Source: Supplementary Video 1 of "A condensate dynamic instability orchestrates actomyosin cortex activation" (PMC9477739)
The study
The authors ask how the first active, tension-generating actomyosin cortex (the actin and myosin layer beneath the plasma membrane) is organised when Caenorhabditis elegans oocytes mature. In this worm, oocyte maturation and the onset of the meiotic divisions coincide with ovulation and fertilization. Oocytes are fertilized inside the hermaphrodite mother as they pass through the spermatheca, the sperm-containing organ.

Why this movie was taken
It is the basic in utero description, made inside the mother by spinning disc confocal microscopy; no perturbation is stated. Magenta is LifeAct::mKate, which labels F-actin; green is H2B::GFP, which labels histones and so marks chromatin. There is one panel with both colours merged. The printed clock (min:s) runs from 00:00 to 11:12 over 225 frames, about 3 s apart if evenly spaced. Whether the clock's zero is set to a biological event is not stated. Scale bar 10 µm. No structures are labelled in the frames.

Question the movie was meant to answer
How do the amount, distribution and dynamics of F-actin at the oocyte surface change, if at all, during the oocyte-to-embryo transition?

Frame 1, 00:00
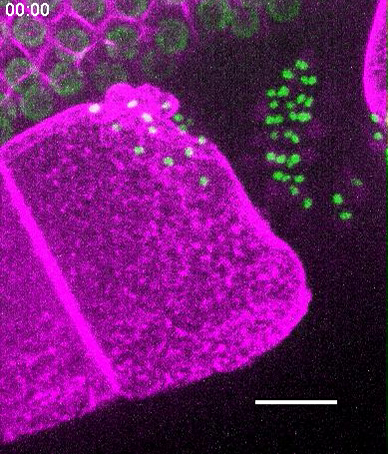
The most proximal oocyte waits at the end of the assembly-line gonad of *C. elegans*, about 4 µm short of the sperm store it must pass through to be fertilized. A broad F-actin-rich boundary, probably both cells' cortices seen together, separates it from the next oocyte in line. The honeycomb of smaller compartments is germline further from the exit, with round nuclei still in interphase-like or early meiotic form. The compact H2B spots, about 1 µm across and clustered beyond the oocyte, are sperm nuclei marking the spermatheca. The spermatheca's own wall is almost dark, so LifeAct here mainly reports germline actin. The actin-rich edge beyond the sperm is probably an earlier embryo in the uterus.

In other work, a sperm-derived signal triggers maturation, then sheath contraction drives the oocyte into the spermatheca. The movie asks whether surface F-actin reorganises during this passage.

At 00:00 the oocyte has not been ovulated, though one end bulges. LifeAct lines its edge and finely speckles its face. No oocyte nucleus is identifiable, so maturation stage is uncertain. About a dozen more H2B spots lie along its upper flank, beside F-actin-rich lobes about 3 µm wide. These are probably stray sperm and the residual bodies left from sperm formation, which in other work collect the spermatids' actin (PMC6485759) and linger in the proximal gonad (PMC7340503).

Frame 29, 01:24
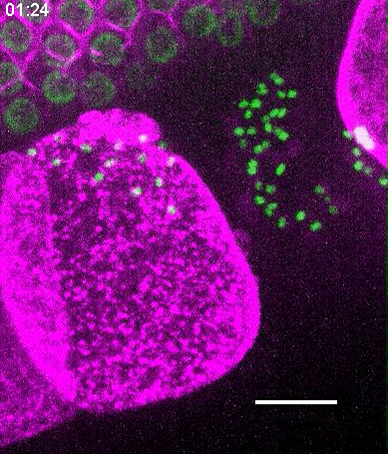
The oocyte is rounding up while F-actin at its surface gathers into discrete foci. In other work, rounding coincides with nuclear envelope breakdown, the first visible step of ovulation (PMC5148669). The concave shoulder facing the sperm store fills out, and the flat boundary with the next oocyte bows and widens, first slightly, then into a broad crescent after about 00:42. That crescent is probably two curved cortices overlapping obliquely, more than new actin.

The fine LifeAct haze becomes coarser over the interval, clearest from about 00:57: distinct foci rise from about 1 to 7 per 100 µm². By 01:24 they form a field of submicron puncta and short rods separated by darker gaps, as expected if actin nucleators cluster and assemble local F-actin. They sharpen as much far from the flank sperm as beside them, which speaks against a trigger spreading from those sperm. Cortical tension or sheath squeezing could each drive the rounding; LifeAct alone cannot tell them apart.

The oocyte still lies outside the sperm store. Sperm and germline shift with it, indicating tissue movement, not ovulation. At the edge of the uterine embryo, an oval body about 2 by 3 µm, rich in both H2B and F-actin, comes into view; it is probably a polar body.

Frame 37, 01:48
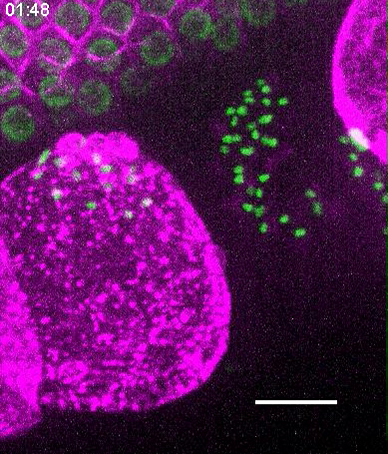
The oocyte's surface F-actin is resolving into sharper, well-separated foci. The crowded puncta and rods at 01:24 are clumped by about 01:36, and by 01:45 to 01:48 many are distinct foci up to about 1 µm across with wider dark gaps, densest in the half away from the residual bodies. Distinct foci more than double, from about 7 to 17 per 100 µm², as fine haze condenses into them. Much of their pattern survives from one frame to the next but is largely replaced within about 12 s, so individual foci probably form and disassemble in roughly ten seconds, though cell movement contributes. In other work, activation of this cortex is accompanied by hundreds of transient condensates rich in N-WASP, Arp2/3 and actin (PMC11648614). These foci probably correspond, but no nucleator or myosin marker is present here, and no connected contractile network is visible yet.

The oocyte becomes rounder and slips a few micrometres away from the sperm store, beyond the smaller shift of the sperm themselves, so ovulation has not begun. Sheath contraction probably moves it.

The dozen or so H2B spots near the residual bodies exceed the six bivalents expected, so most are probably sperm rather than oocyte chromosomes.

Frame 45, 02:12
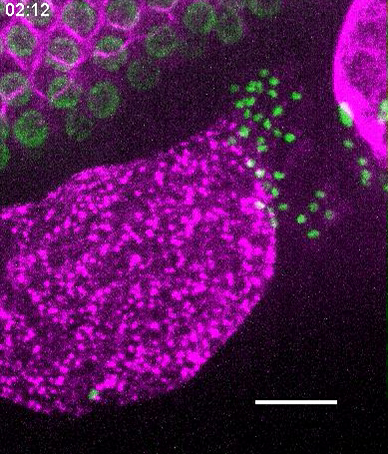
Ovulation is now under way: the oocyte squeezes into the sperm store. It first slips back slightly, carrying the residual bodies and their sperm out of view. At 02:03 a narrower bulge pushes forward from a band crowded with F-actin foci. By 02:09 the cell has opposed indentations, and by 02:12 its front spreads among the sperm, displacing some and lining its edge with others.

The indentations move rearward as the front enlarges, so they probably mark the unlabelled spermathecal mouth. A lone H2B spot, perhaps a sperm at the lip, moves back with the lower one. About half the visible cell is ahead of the waist at 02:09 and three quarters at 02:12. In other work, contracting sheath cells pull the spermatheca over the oocyte, so this narrowing need not be oocyte contractility.

Discrete foci now cover the visible surface more evenly, including the newly advanced front, at more than 20 per 100 µm², and the thick rim has become punctate. This cortical state precedes contact with the sperm store at the front, although stray sperm already lay along the oocyte's flank. Fertilization itself cannot be resolved.

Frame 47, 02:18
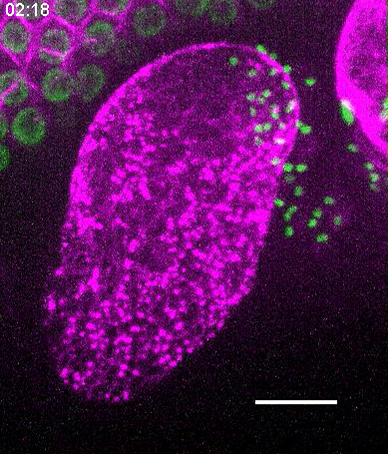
The oocyte finishes its surge past the waist. About three quarters of the visible cell was already ahead of it at 02:12 and over nine tenths is by 02:15; by 02:18 the waist is gone, the rear has been drawn forward into a free, tapered end, and the cell is about 45 µm long. The whole passage, from the first bulge at 02:03, takes about 15 seconds. The waist's rearward passage supports its being the spermathecal mouth. This speed fits the sheath pulling the spermatheca over the oocyte, as known from other work, better than slow oocyte-driven movement.

Sperm now line the leading edge and overlie part of the front, so contact is extensive, but no sperm entry can be identified.

F-actin foci persist through this deformation, most separate at the trailing end and more clumped toward the middle. The front's focus-poor centre, bounded by a smooth rim, is probably cytoplasm in optical section, because the swelling cell moved through the focal plane; it does not establish local loss of cortical actin.

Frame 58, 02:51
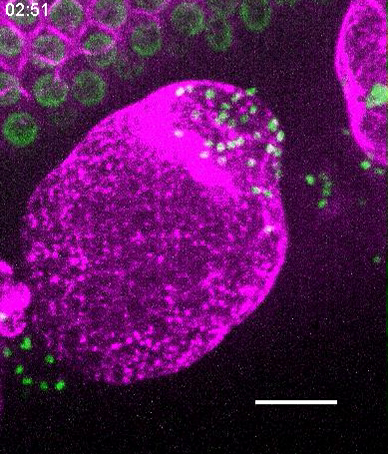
The oocyte relaxes from its squeezed, elongated form into a broad, rounded cell, mostly by 02:36. A shallow notch remains on one flank from 02:21, where the sperm-covered front joins the body. The spermathecal mouth may therefore have slipped forward, leaving only this front cap inside the sperm store; how much of the body is enclosed is unclear because the wall is unlabelled.

Its F-actin becomes strongly regional. From 02:30 LifeAct builds up behind the sperm-covered front, at first as separate patches, and by 02:45 as a dense, nearly continuous band beneath a cap of several dozen sperm. The band lies across the cell at about the level of the notch, so cortex may be compressed or folded in a constricted neck there, though actin assembly could also brighten it. LifeAct strands run among the sperm, so the cap probably includes oocyte surface. No sperm entry is identifiable.

Elsewhere the foci become smaller and fainter after about 02:39, especially centrally, and remain clearest near the rear. Net disassembly could explain this, but so could a shift in focal depth. No connected contractile network is established yet. The residual bodies and their sperm reappear behind the oocyte, apparently left outside the passage.

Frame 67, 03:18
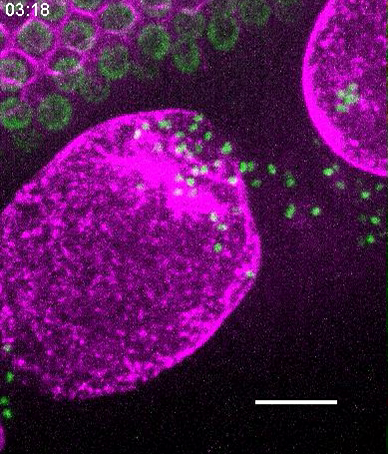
The oocyte, its front held in the sperm store, keeps its rounded form while its surface F-actin begins to reorganise. The dense band beneath the sperm cap stays intact to about 03:06, then becomes patchier, and by 03:18 it is broken into streaks and smaller clumps. This loosening suggests that the band was a transient build-up or fold, now disassembling or flattening as the sperm-side bulge merges with the cell outline. A lone H2B spot on the flank just behind the cap, and then a few others, creep rearward over the body, perhaps sperm carried on the spermathecal lip.

Over the rest of the face, separate foci give way first to finer puncta, then by 03:18 to short strands and clusters that partly join. This could be an early step toward a connected meshwork, although a changed focal plane could contribute, and LifeAct cannot report myosin or tension.

Germline, oocyte and uterine embryo shift together by a few micrometres, so the mother is moving rather than the oocyte advancing. The embryo's H2B mass resolves into about half a dozen bodies, probably condensed maternal chromosomes turning or entering focus; with a polar body seen earlier at its edge, it is probably in meiosis II. No sperm entry is identifiable.

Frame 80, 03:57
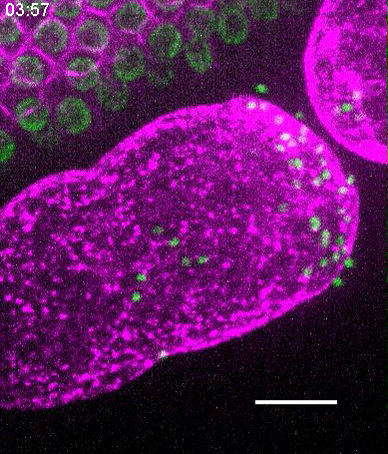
The spermatheca is drawn over the oocyte again as a new waist travels toward its rear. After slow rounding of the front until about 03:36, paired indentations appear just behind the sperm-covered front by 03:45 and move rearward, and the front advances about 6 µm between 03:51 and 03:57. Sperm overlying the cell move rearward by a similar distance in the same seconds, so the lining slides back as the oocyte goes forward. The lone H2B spot that crept along the flank now sits at the lower indentation and moves with it, as at 02:12, so this is probably the spermathecal mouth. Entry therefore seems to have been incomplete, or partly reversed, until now. Exit into the uterus is possible but less likely.

The dense F-actin band shifts toward the sperm-lined front, narrows by 03:51 and spreads into a fainter layer by 03:57, as expected if compressed or folded cortex were unfolding, though disassembly could contribute. Elsewhere, the strands return to separate bright foci, from about 12 to 18 per 100 µm² and densest behind the waist, which weakens my suggestion of an emerging meshwork. Sperm now cover the front, but none is seen entering.

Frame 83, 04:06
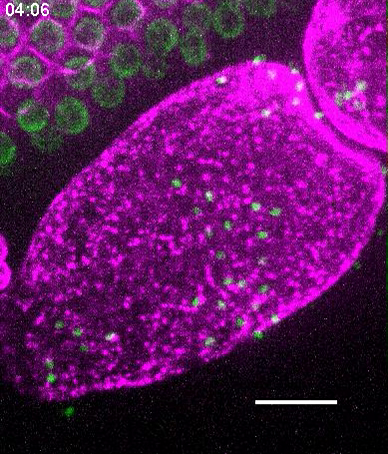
The spermatheca is pulled almost completely over the oocyte. Within 9 s the waist travels to the cell's rear, and the lone H2B spot at its lower lip moves back about 13 µm. A recognisable group of six sperm keeps its arrangement and shifts rearward by a similar distance, while the germline barely moves. The sperm are therefore probably carried on the spermathecal wall as it slides over the oocyte, as expected from sheath pulling.

The front advances only a few micrometres and flattens, then dents, against the neighbouring embryo, whose outline holds; an eggshell probably stiffens it.

F-actin foci remain separate across the oocyte and become clearer at the front, with a few short rods and arcs among them. The dense LifeAct zone persists at the end near the embryo, where the surface is compressed or obliquely viewed. No connected network or sperm entry is evident.

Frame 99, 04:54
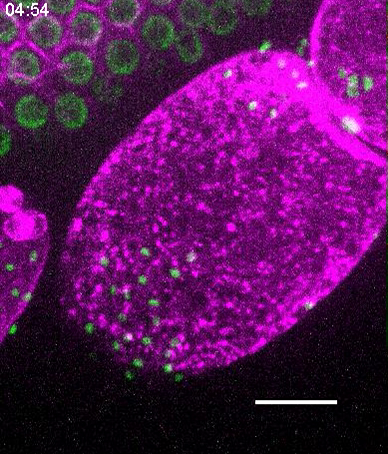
The oocyte now appears fully enclosed: its rear pulls free and the cell recoils from an elongated form into a broad ovoid. The spermatheca slides mostly within the first 9 s, carrying the sperm group rearward by several micrometres. Sliding then slows while the tapered rear shortens and rounds, and by 04:45 a clear gap separates it from the cell behind, probably the next oocyte. The spermathecal entrance has probably closed there, though its wall is unlabelled. Sperm gather over the oocyte's rear, while others, with the residual bodies, ride on the neighbouring cell's tip, perhaps left outside. No sperm entry is identifiable.

F-actin remains in separate foci after squeezing ends, so their persistence does not need ongoing passage through the mouth. They are coarser toward the rear and finer centrally by 04:54, with a few short rods but no connected network. The visible part of the neighbouring cell has a smooth rim and fine haze, suggesting that foci accompany maturation, although focal depth may differ. The dense LifeAct zone stays where the oocyte presses against the embryo.

The embryo's chromosomes resolve into two parallel sets by 04:48, as in meiotic metaphase or early anaphase, and the polar-body-like oval reappears at its edge.

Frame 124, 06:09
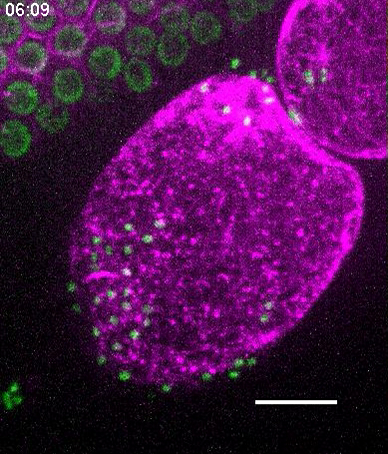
The oocyte settles into the spermatheca and rounds up while its surface F-actin changes little in amount. Its rear retracts about 5 µm in the first 12 s, then shape change slows. The next oocyte withdraws and leaves view, supporting the idea that the entrance has closed. The embryo continues to dent the front, and the oocyte bulges beside it.

Foci stay separate and look finer by 06:09, but their density holds at about 13 per 100 µm², and the oocyte dims no more than the germline does. Bleaching therefore accounts for the dimming, and net disassembly is not shown. Long strands appear among the foci: one about 7 µm long crosses the central face around 05:36, another lies near the sperm-covered rear at 05:57, and a 4 µm arc stands there at 06:09. These could be bundled filaments or membrane folds. They are too few to show a connected, contractile cortex.

The dense front zone thins along the embryo but persists as a streaked patch among sperm. Rear sperm largely keep their pattern from 05:18, consistent with attachment to the enclosing wall; no entry is identifiable.

The embryo's two chromosome sets stay about 2 µm apart, so segregation is not yet evident.

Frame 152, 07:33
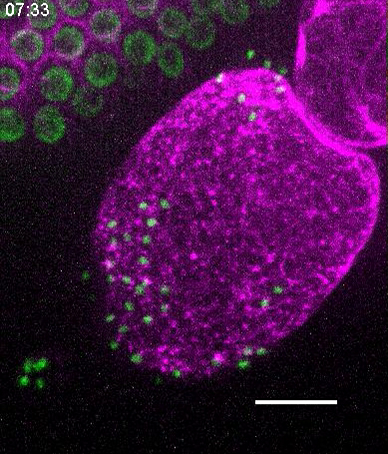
The enclosed oocyte keeps its ovoid shape while its dense front F-actin zone disperses and the rest of its surface changes slowly. That zone stays dense to about 06:51, then shrinks and breaks into small separate foci by 07:33. The sperm over it keep their arrangement and stay in focus, so a focal shift is a weaker explanation than net disassembly or unfolding. LifeAct stays strong where the oocyte presses on the embryo, probably partly because two surfaces lie close together there.

Elsewhere foci look finer and dimmer, especially centrally, with a few short strands, but their density slips only from about 13 to 11 per 100 µm² and part of the dimming is bleaching. The 06:09 arc is gone by 06:24, and long strands along one flank around 06:51 to 07:06 vanish by 07:18, so they are probably passing folds or bundles. No connected contractile network is evident.

In the embryo, the two chromosome sets and the polar-body-like oval both fade from about 06:24 and are out of view by about 07:06, so its optical section is probably changing. F-actin strands and uneven cortical thickenings appear there; cortical ingression is possible, but the changed section could explain them too. Rear sperm hold their pattern; none is seen entering.

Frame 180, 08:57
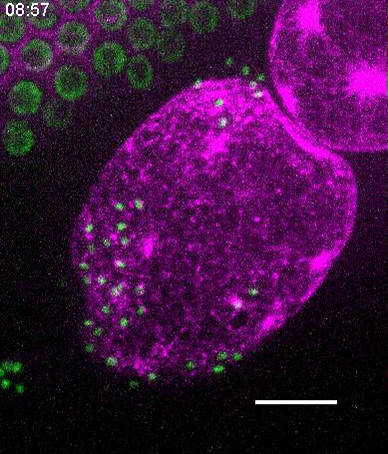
The oocyte's surface F-actin is shifting from many fine foci to fewer, larger accumulations. The small puncta keep thinning, while patches about 2 to 3 µm across come and go. One sits among the rear sperm at 07:48 to 08:00 and is gone by 08:15; a central strand and a rear arc at 08:30 vanish by 08:42. By 08:57 several patches stand along one flank and on the face. They probably reflect local filament gathering, perhaps by early pulsed contractility, though folds remain possible and no myosin is labelled.

The front zone re-densifies by 08:00 to 08:15, then loosens into streaks and a separate patch farther back. Its earlier fading was therefore not a lasting loss.

The neighbouring embryo gains large radiating F-actin patches, two prominent by 08:57, while its earlier strands disappear. These resemble contractile cortical foci, but its section may have changed. Oocyte and sperm shift together by about 3 µm, so the mother is moving; no sperm entry is identifiable.

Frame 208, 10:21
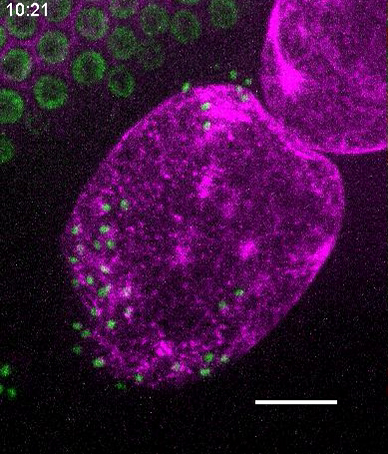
The oocyte's surface now makes larger, transient F-actin patches more widely, including on the sperm-free central face. The flank patches from 08:57 mostly disperse by 09:39, with short oblique strands appearing between the foci around 09:24. Patches brighten at the rear by 09:54. On the central face one emerges faintly at 09:54, peaks about 10:06, and is elongated and breaking up by 10:21, when two new ones stand beside it. This build-up and dispersal over tens of seconds at one place fits pulsed actomyosin contractility, as in the zygote cortex in other work, better than passive folds, since the cell's shape barely changes. Myosin and inward flow remain untested, and small foci persist between patches.

The front zone behaves differently, consolidating from streaks into a dense patch that lasts from 09:54 to 10:21.

In the embryo, the radiating patches fade and a wedge-shaped one forms where a bright strand draws inward from the edge, probably a local cortical contraction or ingression. No sperm entry is identifiable.

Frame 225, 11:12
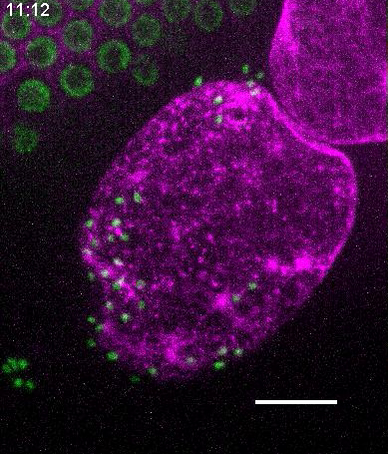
The oocyte's surface keeps turning over larger F-actin patches as the movie ends. Those on the central face weaken by 10:39 and are gone by 10:48, leaving fine puncta. Others last from about 10:30 to 10:54, among the rear sperm and on the rear flank. By 11:12 new ones stand near the rear and a sperm pair, and flank F-actin that lined the edge at 10:39 extends inward as two joined patches. Lifetimes of tens of seconds at changing sites support pulsed contractility. The sperm-lined flank dents by 10:54 beside a patch, which could reflect local tension or squeezing by the spermathecal wall.

The front zone breaks up too, shrinking to a clump by 10:39 and dispersing by 11:03, so it is less distinct from the pulsing cortex than I suggested.

The embryo's wedge frays from about 10:36 and is gone by 10:54, and the bright strand behind it shortens toward the edge. A slight kink with a faint F-actin streak remains there at 11:12, suggesting an ingression that is relaxing but not fully flattened.

Across the movie, dense small foci thin and larger transient patches appear among those that remain. Sperm entry and myosin activity remain unresolved.

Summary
An ovulating *C. elegans* oocyte passes into the sperm-filled spermatheca while its surface F-actin is rebuilt. At 00:00 the oocyte has a continuous F-actin rim and fine surface speckle. From about 00:57 the speckle condenses into discrete foci, which reach over 20 per 100 µm² by 02:00–02:12 and whose pattern is largely replaced within about 12 s. A waist, probably the spermathecal mouth, sweeps over the cell in about 15 s (02:03–02:18). Entry then seems incomplete or partly reverses: a notch remains behind the sperm-covered front. At 03:45–04:06 a second waist sweeps to the rear, carrying sperm with it. In other work, contracting sheath cells pull the spermatheca over the oocyte, which fits. The oocyte appears enclosed by 04:54 and rounds up. Foci dip after the first surge, recover to about 18 per 100 µm² by 03:57, then decline slowly to about 10 by 08:57. From about 07:48, patches 2–3 µm across appear and disperse over tens of seconds, at more sites by 10:21 and still at 11:12. Pulsed actomyosin contraction is likely but unproven here; in isolated oocytes of the same study with labelled myosin, comparable later F-actin patches are rich in NMY-2. Sperm entry is never resolved.

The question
Partly answered. Surface F-actin clearly changes in organisation and dynamics: fine speckle with a continuous rim (00:00), dense short-lived foci (02:12, 03:57), fewer foci (07:33), then larger transient patches among remaining puncta (11:12). Foci therefore come first and thin before patches become common, though the two overlap. In other work, activation of this cortex is accompanied by transient condensates rich in N-WASP, Arp2/3 and actin (PMC11648614), which these foci resemble. No net loss of F-actin is shown: oocyte LifeAct dims by about 40%, but germline LifeAct dims by about 55%, so bleaching can account for it. Nucleators, myosin and tension cannot be read here, and no connected contractile network is established. Links to fertilization or meiotic stage remain untested.

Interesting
1. The foci appear as the oocyte rounds, before its front meets the sperm store, and the next oocyte seemed smooth at 04:54. Stray sperm already lie along one flank, but foci sharpen equally near and far from them. In other work, rounding coincides with nuclear envelope breakdown (PMC5148669), so maturation signalling may start the foci. I am moderately sure; earlier sperm signals cannot be excluded. Test: image spermless and fertilization-defective mothers, with oocyte chromosomes in view.

2. Entry seems to take two sweeps, and sperm slide past the oocyte in fixed patterns. Sperm may be anchored to the spermathecal wall, and the mouth may slip before gripping. I am fairly confident about sperm moving with the wall, less so about slippage. Test: label the spermathecal wall, sheath and sperm membranes, and repeat across ovulations.

3. The neighbouring embryo carries a probable polar body and about half a dozen H2B bodies (03:18), which form two parallel sets about 2 µm apart (04:48–06:24); it is probably in meiosis II. It later shows radiating F-actin patches (08:57) and an inward-drawn wedge (10:21) that has dispersed by 10:54. In other work, shallow ingressions form across the cortex during meiosis I polar body extrusion (PMC10569601), so a meiotic contraction is plausible, but a changed section could mimic it. Test: image myosin, membrane and spindle in three dimensions, then inhibit myosin.

